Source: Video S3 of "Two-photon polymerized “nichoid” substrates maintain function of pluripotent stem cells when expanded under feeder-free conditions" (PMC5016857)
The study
The authors grow R1 mouse embryonic stem cells without a feeder layer on laser-written 3-D microstructures ("nichoids"), flat glass or decellularised kidney matrix, and compare pluripotency and differentiation markers. The cells form clusters called embryoid bodies.

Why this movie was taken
It belongs to the long-term control culture on flat 2-D glass without microstructures, used to characterise the cells. The cytokine LIF was present until day 3 and absent afterwards; this recording is from day 19. It is a single transmitted-light view of living cells, taken with a digital camera on an inverted microscope, with no fluorescent marker; the colour tint is not a label. The caption refers to embryoid bodies and the cells surrounding them, but nothing in the frames is labelled, and the vertical line at right is not explained. Frame interval and scale are not given; many frames in the file are repeats.

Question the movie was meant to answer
What, if any, movement do the embryoid bodies and the cells around them show at this stage, where, and with what timing?

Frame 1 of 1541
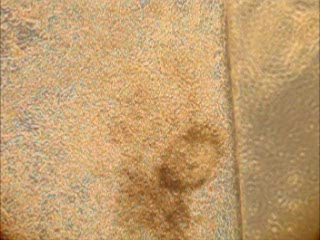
These mouse embryonic stem cells have had sixteen days without LIF, the cytokine that holds them pluripotent through STAT3, so by day 19 many have probably left the stem-cell state. In other embryonic stem cell cultures, LIF withdrawal lets clusters form the three germ layers. Some mesodermal cells become cardiomyocytes, where pacemaker-like depolarisation triggers calcium release and actomyosin shortening, and gap junctions spread the beat to their neighbours. The recording can test whether anything here moves, whether the embryoid body and surrounding cells move together, and whether the rhythm is regular. Rhythmic local shortening would point to cardiac-like cells, while slow drift would suggest migration or stage movement.

At this moment the culture is crowded. On one side of the line, which is probably the glass edge, cells form a nearly continuous, granular layer. Within it, an embryoid body stands out as a dense rim around a paler centre, joined to another dense mass; thick, piled-up tissue absorbs and scatters more light. The pale centre may be a fluid-filled cyst, common in older embryoid bodies, or simply thinner tissue. Beyond the line, smaller rounded bodies lie more sparsely, beside a broad, pale, wrinkled patch that may be another cell sheet. One still frame cannot show beating, and without markers the cell types remain unidentified.

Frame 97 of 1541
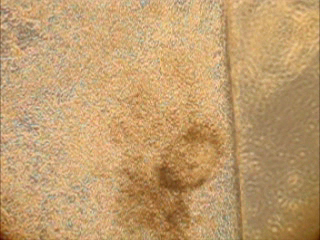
The cell layer beside the embryoid body is beating: it contracts and recoils around frame 34, rests, and is at the height of a second contraction now. In each beat, cells from all around converge on a focus in the layer close to the embryoid body's edge, then return to the same places. The moving area is about two embryoid-body lengths across, while the shift itself is only about a hundredth of that length. Convergence from every side, with full recovery, is what active shortening in an attached, elastic sheet produces; migration would accumulate, and stage movement would carry everything together. The line stays put, and so do most of the sparse bodies beyond it, though a few small ones drift.

The embryoid body is not still. Its side facing the focus is drawn toward it with each beat, and its far side moves much less, as expected if junctions or shared matrix pass on a pull from outside; weak shortening within its near wall is also possible. Cardiomyocytes are the likeliest source, since mouse embryonic stem cells form compact beating syncytia driven by spontaneous calcium release (PMC6297156), but no marker identifies them here. The two beats peak about 63 frames apart, and a single interval cannot show whether the rhythm is regular.

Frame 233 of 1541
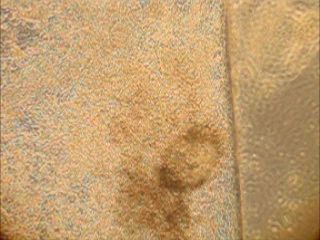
The cells beside the embryoid body relax from the previous beat, then contract and recover twice more, with peaks near frames 142 and 196, and are at rest in the current frame. Each time they converge on the same focus and return to the same arrangement, so a fixed group of contractile cells is pulling on an elastic, attached layer. Successive peaks are about 45 and 54 frames apart, so the beat is repetitive but its interval varies. The contraction itself is brief, about seven frames at half height, and the tissue spends most of each cycle relaxed.

If these are cardiomyocytes, the rest phase is when calcium is pumped back into stores, actomyosin releases and the membrane drifts toward its next threshold. The nearly equal size of the beats suggests that each impulse recruits the whole group, as in a gap-junction-coupled syncytium.

The embryoid body's rim and dense lower lobe shift in step with the layer, within the three-frame sampling, and recover with it. This fits passive tugging from the neighbouring focus, although weak shortening within its wall cannot be excluded. The field beyond the line shows no such rhythm, which argues against focus or compression as the cause.

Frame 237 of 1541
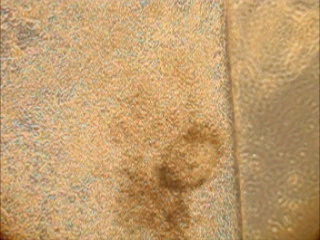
The next beat begins here, in the cell layer beside the embryoid body. The layer is still at rest at the start of this short interval and reaches nearly full contraction within three to six frames, about 45 frames after the previous peak. So fast and local a rise suits excitation-driven shortening, in which calcium released inside cardiomyocyte-like cells activates actomyosin throughout a coupled group, and rules out crawling or stage drift.

The embryoid body's upper rim and near wall shift toward the contracting focus at the same time, within the sampling. The simplest reading is that the contracting layer tugs the embryoid body through their attachments, with the near side moving most; active shortening in the rim could add to it. The line and the scattered bodies beyond keep their places, so a change of focus is unlikely. Relaxation has not started yet.

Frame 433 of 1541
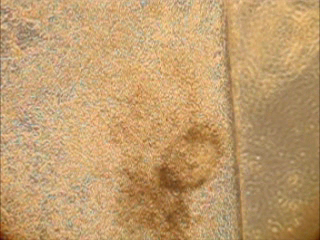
The cell layer beside the embryoid body finishes the beat that had just begun, then beats three more times, with peaks near frames 322, 370 and 430. The current frame catches it partway through relaxation from the last of these, about a third of the full displacement still remaining. Peaks are about 81, 48 and 60 frames apart, so the pacing is clearly uneven, while the size of each contraction barely changes. Variable intervals with constant strength point to a variable pacemaker driving a fully recruited group of cells, rather than to patches of cells dropping in and out. Clusters of cultured cardiomyocytes can likewise keep large fluctuations in beat interval (PMC8178324).

The embryoid body's rim, wall and dense lobe are drawn toward the focus and released with every beat, so tissue around the focus is mechanically linked. After each beat the layer and the embryoid body return to where they were, with no sign of migration, spreading or cyst collapse, which would leave a lasting change. The area beyond the line shows no matching pulses, so compression or focus does not explain the movement.

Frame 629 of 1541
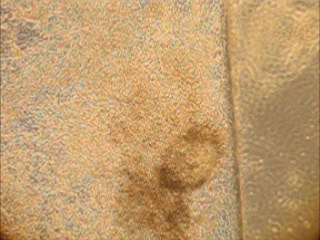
The layer beside the embryoid body relaxes, then beats four more times, with peaks near frames 487, 526, 571 and 613, and is at rest in the current frame. Intervals of about 57, 39, 45 and 42 frames make this a faster and steadier run than the stretch before it. The contractions keep their size and their focus, so the pacing has changed without any obvious change in how many cells take part or how hard they pull. In cardiomyocytes, small changes in pacemaker current or calcium release could shorten the wait between beats this way. The embryoid body follows each beat, pulled mainly on its side nearest the focus, and both tissues come back to the same form, so they remain firmly attached.

Beyond the line, several small bright bodies creep slowly away from the embryoid body, at different speeds and without reversing, while the rounded bodies around them and the line stay fixed. They are probably loose dead cells or fragments carried by a weak current in the medium, since steady one-way drift lacks the recoil of contraction. Crawling by live cells is possible but less likely, because none shows visible spreading or protrusions.

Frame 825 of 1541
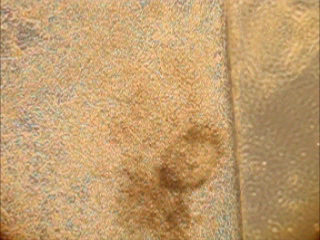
The layer beside the embryoid body beats three times, with peaks near frames 688, 754 and 805, and is relaxed in the current frame. The waits lengthen to about 75 and 66 frames before shortening to 51, while each contraction stays full-sized. A slower stretch with undiminished strength suggests that the pacemaker is firing less often, rather than that the contractile cells are tiring or uncoupling. The embryoid body's near wall and lower lobe are tugged toward the focus and released with each beat, and the tissue returns to its resting form, so there is no net spreading, migration or cyst collapse.

Beyond the line, the small bright bodies continue their one-way drift, untouched by the beats. The one farthest from the line travels about three and a half times as fast as the one nearer it, while the rounded bodies around them stay fixed. Such unequal, unreversed motion suits loose dead cells or debris carried by slow flow in the medium, perhaps at different heights above the surface, where drag differs. Pulling by the contracting sheet would instead move attached neighbours together and let them recoil.

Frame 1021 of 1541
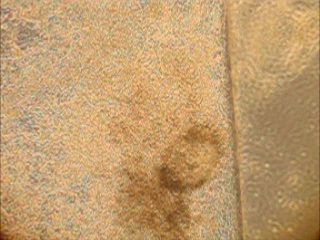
The layer beside the embryoid body waits about 87 frames, the longest pause so far, then beats near frames 892, 952 and 1000 and is relaxed in the current frame. The first contraction after the pause is full-sized, and the next two follow after about 60 and 48 frames. The pause therefore looks like a late or missed impulse rather than failing contraction. In cardiomyocyte-like cells this could come from slow diastolic depolarisation or from an impulse that failed to spread; without calcium or voltage recording the two cannot be separated. The embryoid body's near wall, rim and lobe move with each of the three beats and recover, still most on the side facing the focus.

Beyond the line, the slower bright body edges a little farther away from the embryoid body, while the faster one, already at the border, has left view. Their continued one-way travel still fits loose debris in a weak current, unlike the layer's repeated shortening and return.

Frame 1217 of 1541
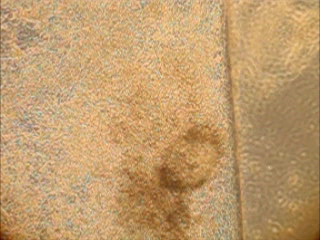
The layer beside the embryoid body beats three times, with peaks near frames 1060, 1120 and 1165, and a fourth contraction is just starting in the current frame, with the layer about a quarter of the way into its displacement. Peaks about 60, 60 and 45 frames apart make this one of the steadier stretches. The same cells converge on the same focus each time and return to the same resting pattern, so the contractile group has kept its place and its attachments through many cycles. Cardiomyocyte-like cells would do this through repeated calcium release and actomyosin shortening, with neighbours stretched and then recoiling.

The embryoid body's rim, near wall and lower lobe are pulled slightly with each beat. Movement fading across the embryoid body, away from the focus, still suggests that it is mostly a passive load. Beyond the line, the slower bright body edges farther away without reversing, as expected of loose debris in a weak current.

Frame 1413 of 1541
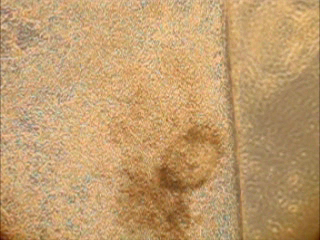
The layer beside the embryoid body is in a faster run: the contraction that had just begun peaks near frame 1219, and four more follow near 1264, 1303, 1342 and 1384. Intervals of about 45, 39, 39 and 42 frames are short and even, and the layer is relaxed again in the current frame. So the same tissue can hold a fairly steady rhythm for several beats as well as skip about. Drift in pacemaker rate would explain this, as would two competing pacemaker sites, but nothing here shows where an impulse starts: layer and embryoid body move together within the three-frame sampling.

Contractions remain close to full size even at the shortest intervals, so relaxation and calcium reuptake are apparently complete enough before the next beat. The embryoid body is tugged and released each time, and neither tissue shows net spreading, migration or cyst collapse. Beyond the line, most rounded bodies stay fixed, which again argues against stage movement.

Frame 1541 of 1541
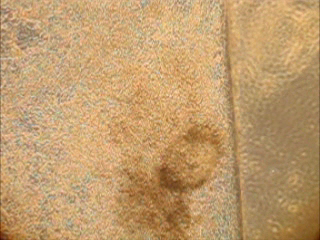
The layer beside the embryoid body beats twice more, near frames 1429 and 1507, about 45 and then 78 frames after the preceding peak, and ends the recording relaxed. Faint textural change in the last frame is spread over the field and lacks the convergence of a beat. The embryoid body follows both contractions and recovers, and the tissue finishes where it started, so nothing shows migration, spreading or cyst collapse. Beyond the line, the slow bright body drifts on and grows fainter, perhaps leaving focus, among rounded bodies that stay fixed.

Across the whole movie the layer beats 28 times at nearly constant strength, about every 54 frames on average, with intervals from 39 to 87. A compact group of electrically coupled, cardiomyocyte-like cells with an uneven pacemaker best explains a movement this repeatable, brief and local. The embryoid body takes part, most on its side facing the focus, so it is probably pulled rather than driving the beat. Without markers the cells' identity stays an inference, and without a known frame interval the rate cannot be given in beats per minute.

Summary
By day 19, sixteen days after LIF withdrawal, these embryonic stem cells have produced tissue that beats on its own. Cells in the layer beside the embryoid body converge on a focus close to its edge, then recoil to the same places, 28 times between frames 1 and 1541. Each contraction is brief, about seven frames at half height, nearly constant in size, and moves cells by about a hundredth of the embryoid body's length over an area about two such lengths across. The embryoid body is drawn toward the focus in step, most on its near side. Beats come about every 54 frames, but unevenly, with slow stretches and faster, steadier runs. The likeliest cause is a coupled group of cardiomyocytes, in which depolarisation releases calcium, actomyosin shortens and junctions pull neighbours until the attached layer recoils; mouse embryonic stem cells are known to form such beating syncytia (PMC6297156). There is no net spreading, migration or cyst collapse. Beyond the line most rounded bodies stay fixed, while a few small ones drift one way, probably as loose debris.

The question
The movie answers it for movement, place and relative timing. The cells around the embryoid body beat spontaneously throughout, strongest in the layer next to it, and the embryoid body moves with every beat, less and probably passively. Layer and embryoid body move together within the three-frame sampling, so no direction of spread can be read. Onsets are 39 to 87 frames apart (mean 54, standard deviation 13), so the rhythm is persistent but irregular. Pauses such as those before frames 322, 688, 892 and 1507 alternate with even runs such as frames 1219 to 1384. The line and the field beyond it do not pulse, which excludes stage movement, focus and compression as the cause. The true rate is unknown because the frame interval is not given, and cardiac identity is strongly suggested but not shown.

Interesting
First, the contraction centres outside the embryoid body, and displacement fades about fourfold from its near to its far side. Cardiomyocytes may have formed in or beneath the outgrowth, with the embryoid body as a load. I am confident of the pattern and moderately confident that the embryoid body is passive. Calcium imaging with later troponin T staining, or cutting the layer from the embryoid body, would test this.

Second, the interval varies by about a quarter while strength barely changes. This points to a variable pacemaker or occasional missed impulses feeding a fully coupled group. Other glass cultures in this study beat too: one at day 20 varies by only about 8% between beats, while another, also at day 20, includes a pause about three times its usual interval. Irregularity therefore differs between cultures. Cardiomyocyte clusters elsewhere also keep sizeable interval fluctuations (PMC8178324). Voltage imaging and blocking the pacemaker current with ivabradine could find the source.

Third, the embryoid body keeps a pale centre inside a dense rim through every beat. This could be a fluid-filled cyst, as embryoid bodies can cavitate (PMC7599659), or merely thinner tissue. The form is clear; its interpretation is uncertain. Optical sections and a dye-exclusion test would distinguish these.

